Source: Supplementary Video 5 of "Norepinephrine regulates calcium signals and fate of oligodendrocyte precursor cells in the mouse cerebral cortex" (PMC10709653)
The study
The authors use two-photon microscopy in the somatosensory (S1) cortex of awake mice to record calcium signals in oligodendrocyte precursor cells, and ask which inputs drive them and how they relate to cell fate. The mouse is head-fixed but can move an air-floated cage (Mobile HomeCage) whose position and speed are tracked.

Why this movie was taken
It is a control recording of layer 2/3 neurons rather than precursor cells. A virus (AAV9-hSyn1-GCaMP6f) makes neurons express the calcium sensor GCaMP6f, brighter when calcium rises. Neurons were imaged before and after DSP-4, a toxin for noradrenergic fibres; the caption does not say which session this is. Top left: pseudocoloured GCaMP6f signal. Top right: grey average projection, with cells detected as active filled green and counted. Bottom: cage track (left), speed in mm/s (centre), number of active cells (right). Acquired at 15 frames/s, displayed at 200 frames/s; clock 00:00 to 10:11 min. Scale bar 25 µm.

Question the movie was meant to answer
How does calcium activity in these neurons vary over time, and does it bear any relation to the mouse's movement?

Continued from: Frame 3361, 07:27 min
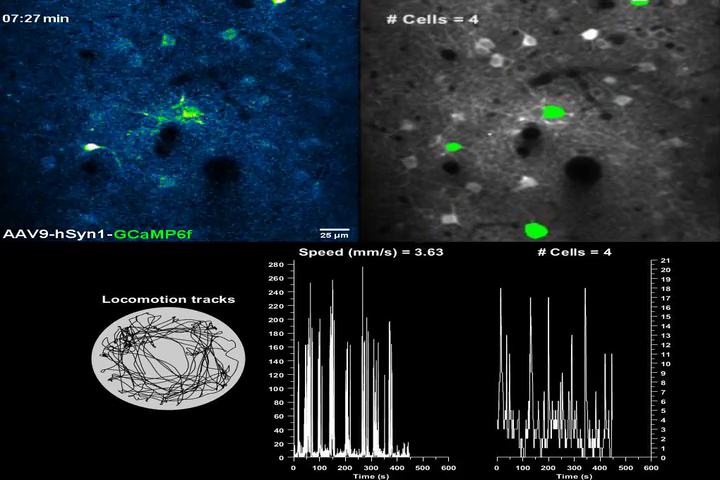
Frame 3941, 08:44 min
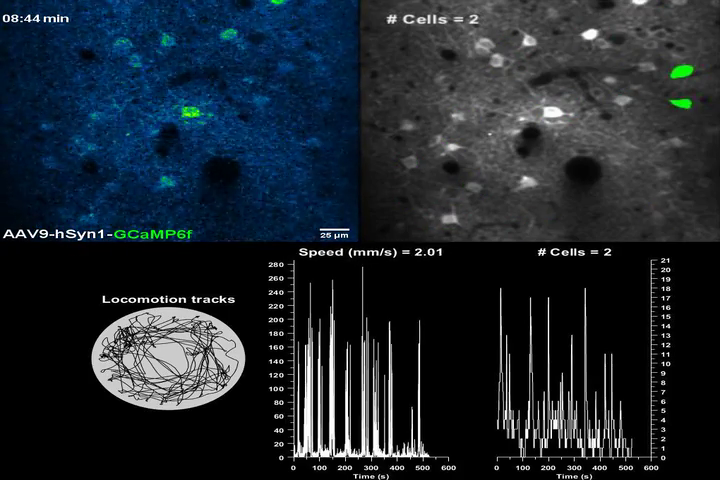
The layer 2/3 network stays in sparse firing for more than a minute, and the ensemble that burst twice within half a minute does not fire together again at burst scale. Only one or two neurons are scored at most sampled moments, none at all for about ten seconds near 08:32-08:41, and a single small rise reaches six near 480 s. That rise precedes a running bout near 200 mm/s, and the count falls as the mouse runs: two neurons at 08:05 at 114.72 mm/s, none as it stops. Motor preparation or arousal could link them, but running again fails to recruit the network broadly.

The scored set keeps changing: an upper neuron appears at 07:40 and 08:05, and one near the tissue edge at 08:05 and 08:44. Several cells still flare alone, including the tissue-edge neuron at about 08:00 and a lower left neuron at about 08:10, so cells probably fire independently, without strong shared drive.

The spot between the central soma and the vessels lights up during the run and stays bright for several seconds after it, while that soma is unscored. It was also active at 05:06 and 06:57. One arching arm past the vessels flashes at about 08:11, but no large burst follows, so these branches do not reliably herald one.

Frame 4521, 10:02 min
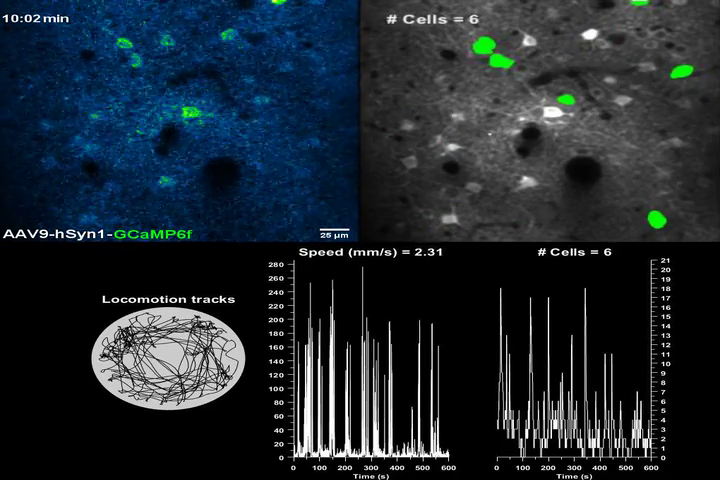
The layer 2/3 network stays in sparse firing to near the end of the recording, with small groups of neurons taking turns instead of bursting together. The count mostly moves between zero and four, with rises to five near 535 s, seven near 545 s and six near 560 s, and reaches six at 10:02. Running bouts near 535 and 560 s reach about 190 and 160 mm/s; each comes with one of these modest rises but no large burst, while the six cells at 10:02 are scored with the mouse nearly still. Over ten minutes, running has been neither necessary nor sufficient for broad recruitment.

Individual neurons remain excitable: at 09:10 one of the upper pair flares with a long process, probably invaded by back-propagating spikes, while the neuropil stays dim. What has waned since about 450 s is probably shared drive, not cell health or sensor signal, since resting brightness holds.

At 09:23 the spot between the unscored central soma and the vessels lights up again, with two left somata scored. Zero cells are scored at 09:36, so this activity does not guarantee a burst.

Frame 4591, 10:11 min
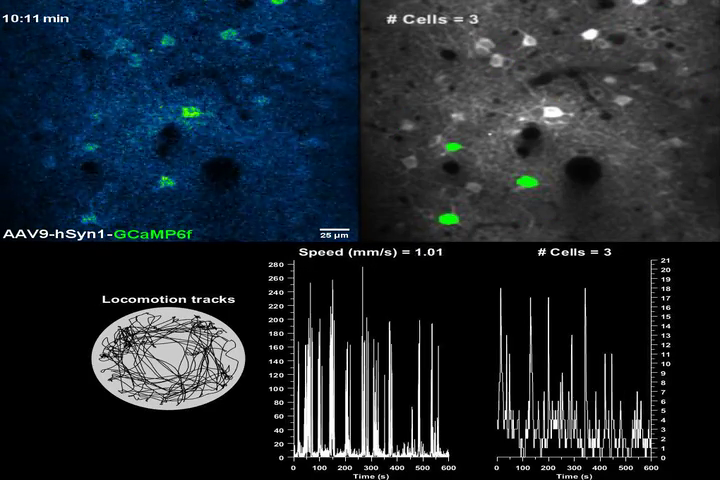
The layer 2/3 network ends the recording in sparse firing, as activity passes within seconds from one small group of neurons to another. The adjacent upper pair is scored until 10:06, then loses one member by 10:08 and the other by 10:11. Three neurons in the lower left join one by one from 10:06 to 10:09; the small left soma flares briefly at about 10:07 and the other two brighten modestly. Sampled speed stays at or below 8 mm/s and no dendritic web lights up, so weak, local input or intrinsic excitability probably drives each cell without the shared drive of the bursts. Two right-hand neurons drop out at 10:03 and return by 10:05 with no visible change in brightness, perhaps hovering near the scoring threshold.

Over the whole recording, these neurons alternate between sparse firing and brief shared bursts that locomotion alone does not predict: about three cells are scored on average whether the mouse runs or rests. Arousal and whisking were not measured, and without knowing the session, this movie cannot show whether noradrenaline shapes the pattern. The late lack of large bursts could reflect a change in brain state or chance.

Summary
Layer 2/3 neurons in S1 alternate between sparse firing and brief shared bursts. When a neuron spikes, calcium enters its soma and often its dendrites, and GCaMP6f reports this indirectly. From about four scored neurons at the start, the network reaches 18 at about 13 s. Large bursts recur near 02:10 (17 cells), 03:19 (17) and 05:42 (18), with smaller ones at 00:36 (13), 00:48 (11), 04:13 (9), 04:48 (13), 06:59 (11) and 07:26 (11). Between bursts the count mostly stays between zero and five cells, whose membership keeps changing.

In bursts, dendrites and neuropil light up together with several somata, which suggests shared synaptic drive plus back-propagating spikes. Thin processes halve in brightness within a second or two, while flaring somata take about 3-5 s, probably through faster dendritic clearance and continued somatic firing; the brightest somata reach the display ceiling, which exaggerates the difference. The score overstates firing: across ten bursts only about 40% of scored somata rise clearly above the neuropil around them. After about 07:30 no burst reaches ten cells, although single neurons still flare and resting signal holds. Waning shared drive, a change in brain state or chance could explain this.

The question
Calcium activity varies as sparse, rotating firing punctuated by bursts lasting seconds, and locomotion predicts it poorly. Sampled about once a second, speed and count are uncorrelated (r about -0.01), and about three cells are scored on average in running and in rest. Bursts occur with the mouse almost still (00:36, 02:10, 04:13, 05:42, 06:59, 07:26), and two start just before speed rises (about 13 s, 03:19). Two fall during or just after fast running (00:48, 04:48), but the fastest run, near 275 mm/s, recruits only a few cells. In the study's companion recordings of a noradrenergic-fibre field and of a precursor cell, plotted activity does rise with running (r about 0.45 and 0.4), so such a link is detectable in this format.

The movie answers the first part clearly and the second partly: here running is neither necessary nor sufficient for a burst. Seven or eight of ten bursts precede running by up to about 11 s, against about five expected by chance, so a weak delayed link would need more animals. The result differs from barrel cortex, where running with whisking raises layer 2/3 activity (PMC6565743). Whisking and arousal are unmeasured here, and the session's DSP-4 status is unknown, so noradrenaline's role is not addressed.

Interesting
Bursts reuse scored neurons: eight of the 11 at 06:59 were also scored at 04:48, and nine again at 07:26. The visible core is smaller: one small left soma flares in all ten bursts and a lower left soma in six. I am confident of that core, not of the wider ensemble, because neuropil signal can inflate scores. Neuropil-corrected correlations against shuffled data, then single-cell optogenetic stimulation, would test it.

Processes near the central soma light up while that soma is unscored, and they are at least two structures. One runs left from the soma (02:54). The other is a spot beside the vessels (05:06, 06:57, 08:05, 09:23), sometimes with arching branches (00:35, 04:08, 06:57, 07:23). The arching branches flash one to six seconds before four of ten bursts, against about one expected by chance, but also flash without one. They probably belong to neurons outside the plane. I am confident of the recurrence, less of the lead. Volumetric imaging with sparse labelling would trace the parent cells.

Some large bursts precede running or occur without it, perhaps because arousal or whisking recruits the network. This is a guess. Pupil and whisker video, with noradrenaline sensor imaging before and after DSP-4, would test it.

